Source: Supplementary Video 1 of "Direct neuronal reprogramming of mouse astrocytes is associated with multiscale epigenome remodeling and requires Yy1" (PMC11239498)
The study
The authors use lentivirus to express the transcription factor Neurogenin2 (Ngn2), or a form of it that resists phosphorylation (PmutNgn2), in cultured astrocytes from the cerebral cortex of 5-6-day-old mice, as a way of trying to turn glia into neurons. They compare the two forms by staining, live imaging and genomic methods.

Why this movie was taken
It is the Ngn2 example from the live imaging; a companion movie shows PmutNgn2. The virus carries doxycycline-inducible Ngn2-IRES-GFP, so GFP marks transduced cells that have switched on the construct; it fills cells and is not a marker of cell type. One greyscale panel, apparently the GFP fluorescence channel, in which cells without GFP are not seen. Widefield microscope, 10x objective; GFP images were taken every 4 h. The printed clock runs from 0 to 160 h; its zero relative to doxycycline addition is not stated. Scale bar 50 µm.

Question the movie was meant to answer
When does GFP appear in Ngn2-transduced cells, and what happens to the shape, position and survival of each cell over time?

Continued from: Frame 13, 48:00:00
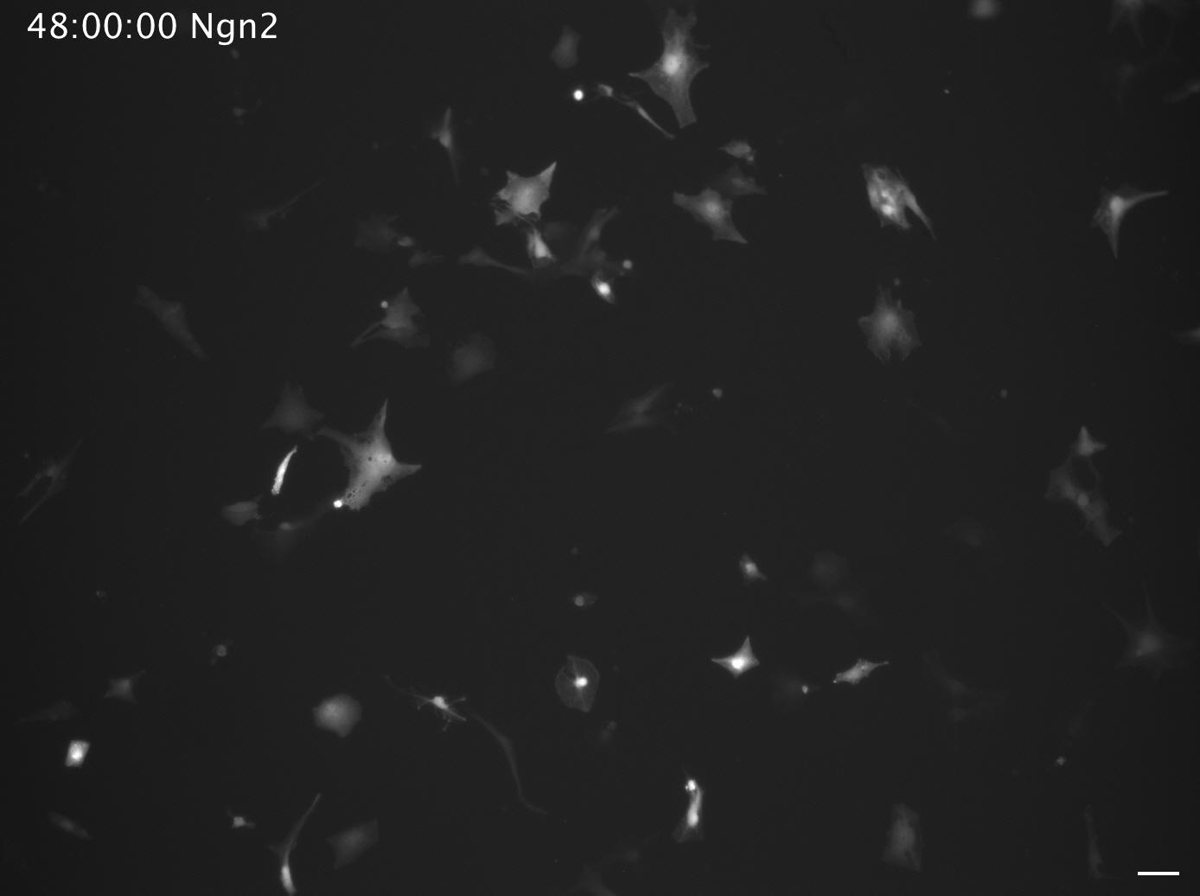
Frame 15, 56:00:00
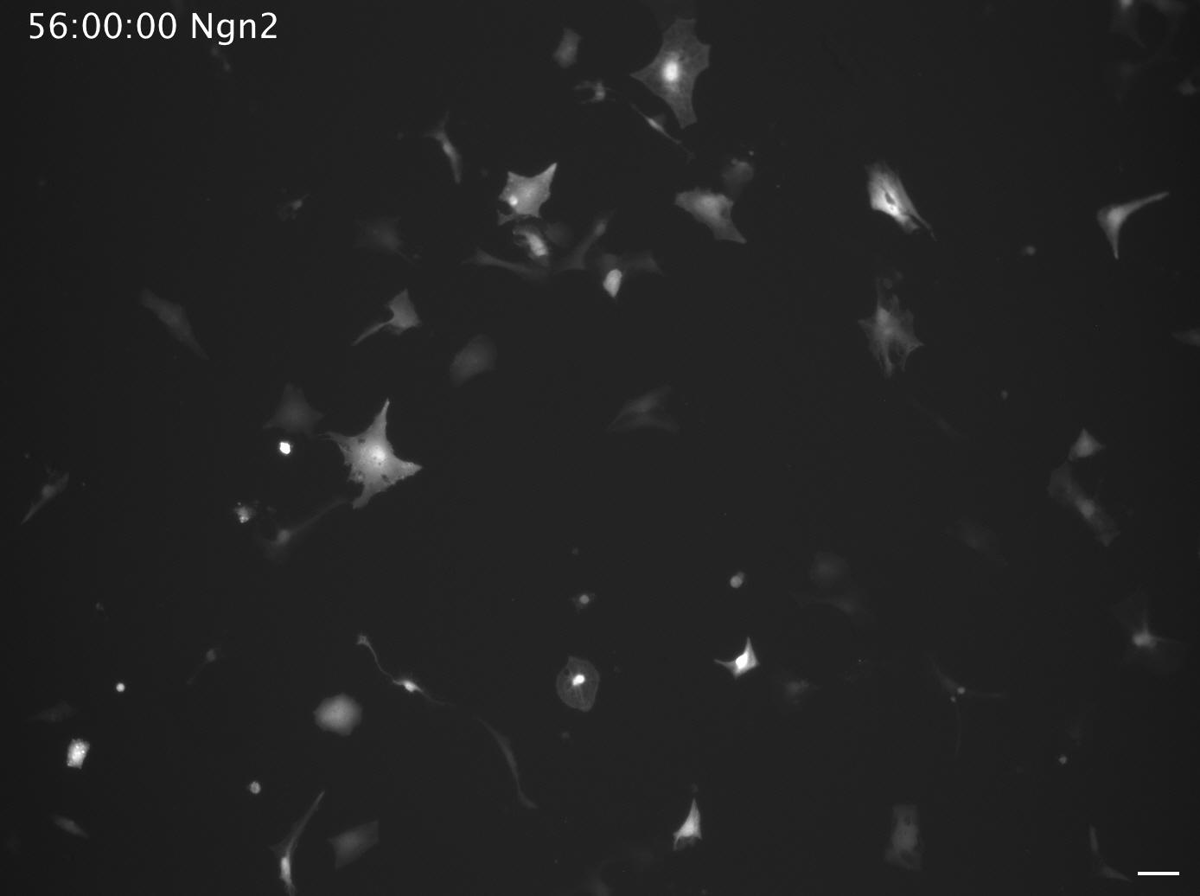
The small branched cell is now behaving much more like a young neuron or a neuroblast-like migrating cell. By 52 h it has dropped most of its short branches and sent out one thin process roughly 130 µm long. By 56 h its soma has moved about 55 µm along that process, which ends in a small swelling like a growth cone, and a thinner process trails behind. Microtubules and actomyosin probably pull the soma forward, as in migrating neurons, but bipolar glia or progenitors can move similarly and no neuronal marker is shown. A faint cell in the lower right also shows a tiny soma with thin processes.

Losses continue: the two earlier balls are gone, the single-process spindle beside the star shortens and then rounds up, and a faint neighbour fragments. Several other compact cells become balls, and a ragged one disappears. The low pair is now a single tapered cell; the ball at its upper end is gone by 52 h, so one of the two probably died. Most spread glia, including the vacuolated star, survive unchanged in type.

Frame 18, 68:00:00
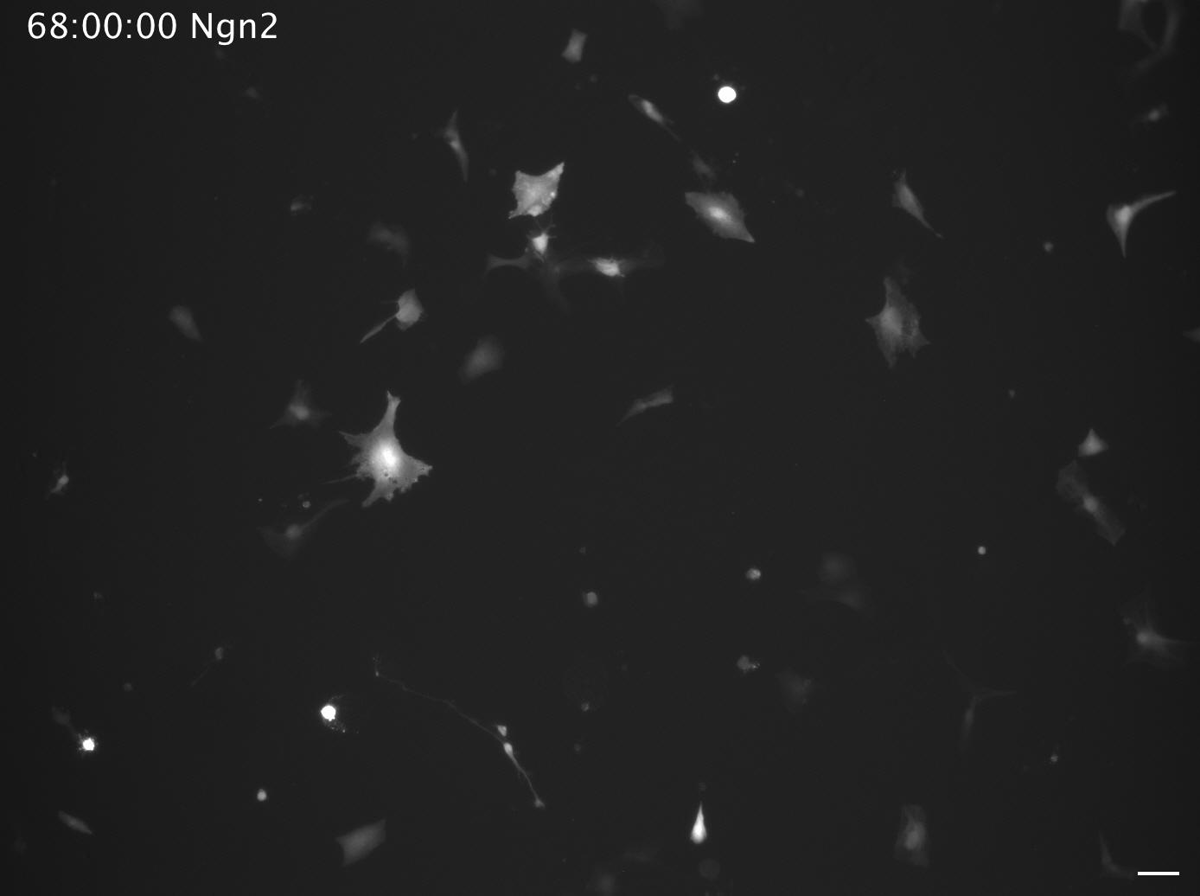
The former branched cell now looks clearly neuron-like. Its small soma travels about 155 µm by 64 h, coming to lie along a faint neighbouring spindle, then steps back about 25 µm by 68 h. By then it has a roughly 75 µm leading process and a very thin trailing one nearly 200 µm long. Microtubule-supported outgrowth with soma translocation would explain this, though identity needs markers. It moves away from the swollen tip I took for a leading growth cone, so it reversed or that tip was trailing. The small body behind its soma lies where the neighbour was, and is probably that cell contracted or its debris.

Death outpaces such conversion. The bright-soma candidate survives to 64 h, then leaves dim fragments, and the disc-shaped cell rounds up and disappears. Two broad glia-like cells, including the large upper one, are apparently replaced by intense balls within 4 h. The bright upper-right cell was probably two overlapping cells: one rounded and vanished, leaving a dim spindle. Yet one compact body in the upper cluster respreads, so compaction can be reversible. The vacuolated star persists with scalloped, partly retracted edges.

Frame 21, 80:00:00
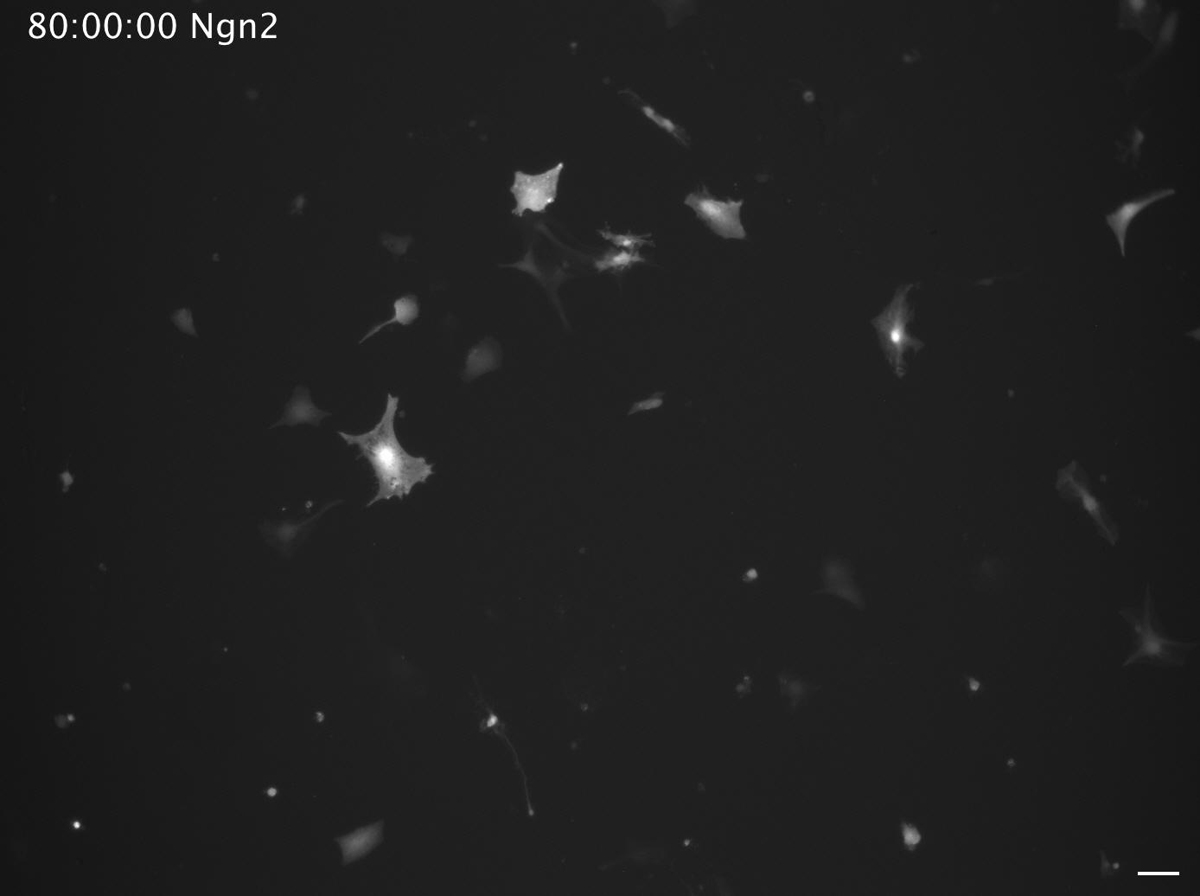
The neuron-like cell is alive and still thin-processed, but it does not keep going forward. By 72 h its soma has slid back about 60 µm along the long trailing process, then it shifts slightly the other way. The opposite tip stays nearly fixed, so that process lengthens to about 120 µm probably by soma movement rather than outgrowth, while the long one fades or retracts. Calling the processes leading and trailing was therefore too firm; motors probably pull the nucleus along an anchored bipolar cell.

Loss remains the commoner outcome. The intense balls from 68 h dim or disappear, favouring death. Several spindles, the small triangular cell and the low tapered cell round up at different times, leaving fragments or nothing within 4 h. The faint thin-processed candidate in the lower right collapses to a small body.

A second compact cell in the upper cluster, just below the broad cell there, respreads by 72 h and crawls about 100 µm to the one that had respread earlier; both have ragged, glia-like edges. The star survives; a rounded cell keeps one unlengthened process, so it is only a weak candidate.

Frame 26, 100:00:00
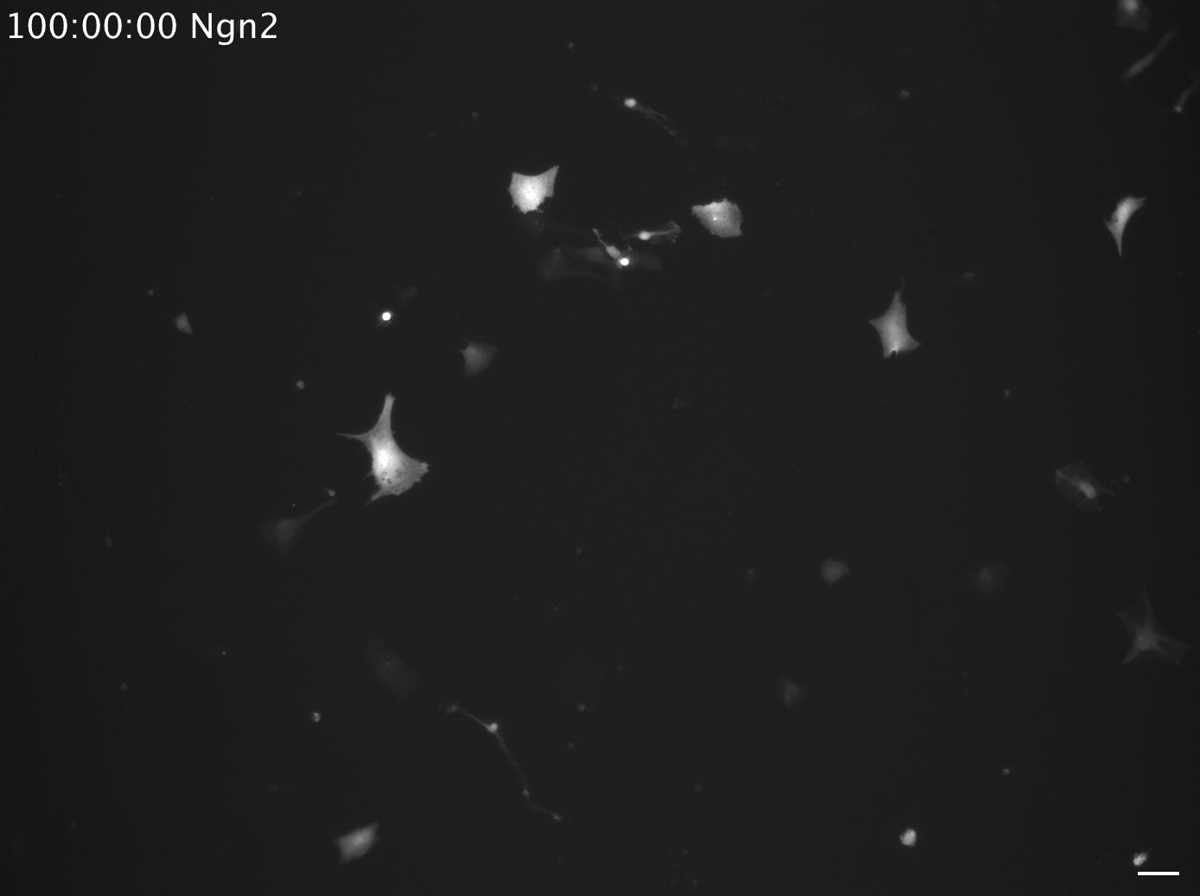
Two routes continue side by side: a few survivors take on thin-processed shapes while other cells die. The neuron-like cell now keeps its soma almost still and grows instead. Its longer process reaches about 30 µm past the tip that had been anchored, with a swelling at the bend, and the opposite one reappears at about 55 µm. This is better evidence for real, probably microtubule-supported outgrowth than the earlier soma sliding.

The upper pair, which I called glia-like, repeatedly contracts and respreads, with small bright somas and fine branches at 92 h and single processes of roughly 40-50 µm at 100 h. The spindle above becomes a small soma with a thin process. These are candidates only, since retracting glia can look alike.

The weak one-process candidate thickens, then becomes a bright ball by 100 h, probably dying. The faint cell near the star rounds by 96 h and leaves a small remnant. Another spindle fragments within 4 h. The star's edge smooths, but it and several broad cells remain glia-like, so reporter expression alone does not ensure conversion.

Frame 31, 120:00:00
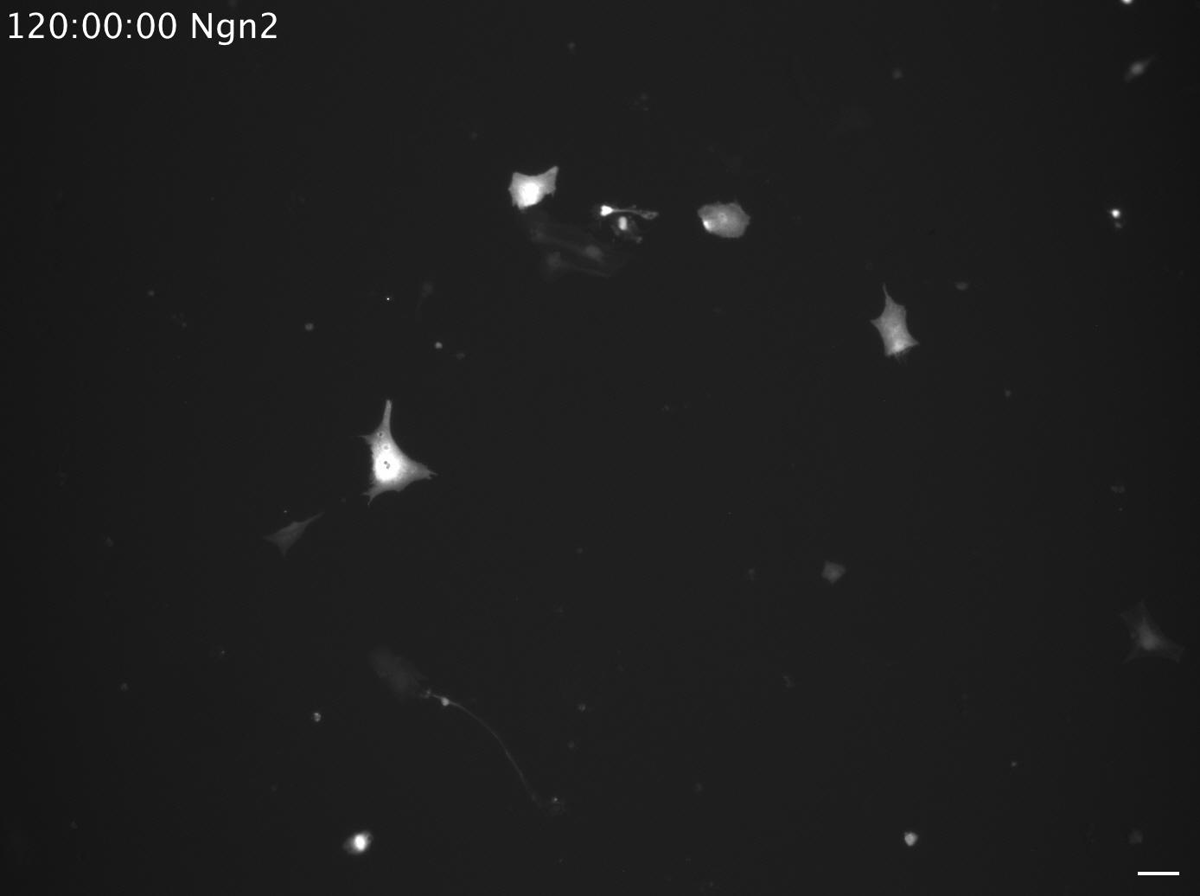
The neuron-like cell lives on, but lengthens again mainly by moving its soma. The soma slides back and forth before a net shift of about 65 µm toward its shorter process, beside a broad faint cell. The far tip stays roughly in place, so the process behind it stretches to nearly 190 µm, probably as motors haul the nucleus along an anchored, microtubule-filled shaft.

The upper pair strengthens as neuron-like candidates. Their somas stay small while thin, partly branched processes, at times about 80 µm long, appear and disappear between 4 h frames. Such exploratory but unstable outgrowth fits immature neurites, though stressed glia could look alike.

Other thin-shaped cells fail: the candidate above them is nearly gone by 104 h, and a right-side cell thins at 108 h, then leaves fragments by 112 h. The bright ball fragments, and a faint broad cell rounds by 116 h and is gone by 120 h, while two more cells compact. The star stays glia-like, but its vacuoles enlarge and one arm retracts.

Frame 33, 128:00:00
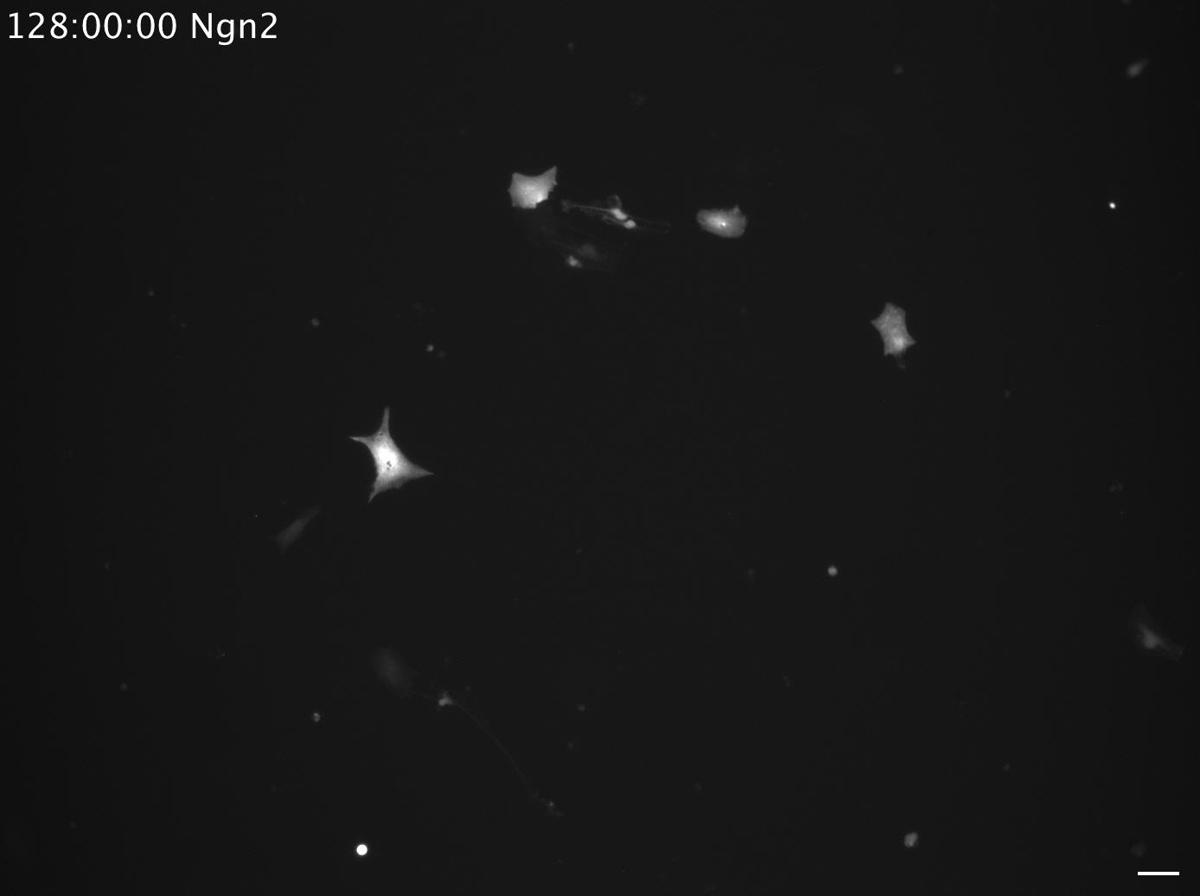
The surviving thin-processed cells keep rebuilding their processes without stabilising them. By 124 h the upper pair's small somas meet beside a fine branched arbor; by 128 h that arbor is largely gone, replaced by a process of about 65 µm toward the broad neighbouring cell and a fainter one opposite. Such rapid actin and microtubule turnover fits exploratory immature neurites, though I cannot assign each process to a soma.

The neuron-like cell's soma slides about 20 µm and returns. A short side process seen at 124 h is mostly withdrawn by 128 h. The long process stays anchored, but its middle is about half as bright as at 120 h. The whole field dims by roughly a quarter, so only part of this can be thinning or GFP loss, a possible early sign of failure.

The low compact cell and a small faint polygonal cell become round balls. One of two faint spread cells below the pair contracts into a compact body while the other stays spread. The contracted ones are probably dying, but this is unproven until they vanish. The vacuolated star narrows and sharpens one arm yet remains glia-like, its vacuoles no longer enlarging steadily.

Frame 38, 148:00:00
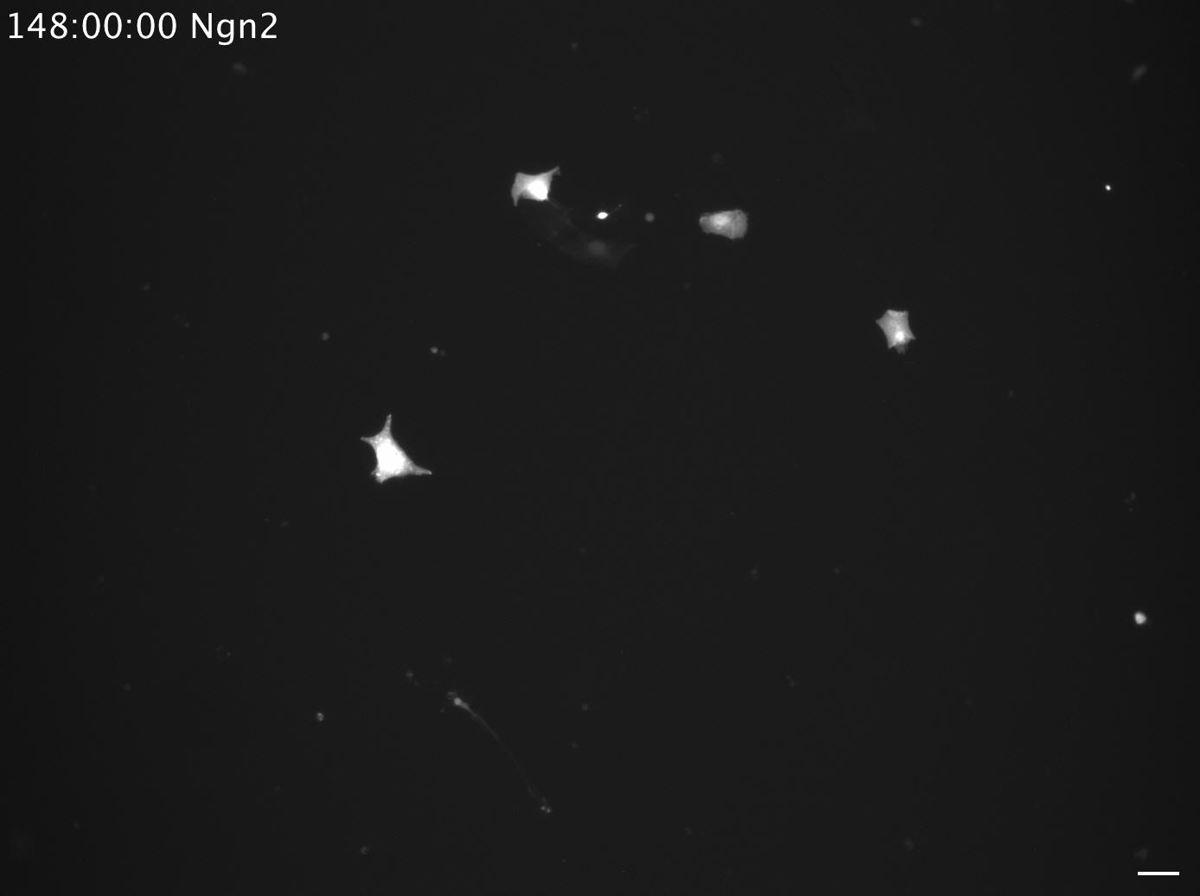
The culture loses its strongest upper neuron-like candidates here, while the broad glia-like cells outlast them. The pair's somas shuttle toward one broad neighbour by 136 h, then draw together, with a process of roughly 90 µm toward the other at 140 h. By 144 h one is only a faint round body, and by 148 h the other has shed its processes and shrunk to a bright spot, probably dying. Immature neurites apparently did not secure survival; live imaging has shown much death during reprogramming in culture (PMC11394536).

The neuron-like cell persists: its soma shifts about 15 µm and then stays put. Its anchored process, about 175 µm long, stays faint along most of its length even after the field regains brightness, and brightens only next to the soma by 148 h, so thinning remains possible. Its broad faint neighbour disappears.

The low ball and small polygonal cell's ball are gone by 132 h, supporting death. The faint spindle near the star rounds by 140 h and vanishes. The contracted cell below the pair is gone by 136 h, also supporting death, while the faint spread cell beside it survives. The star contracts, so its thick centre brightens and hides its holes; it puts out fine threads by 136 h, retracts an arm and turns granular, perhaps stress, but it stays glia-like.

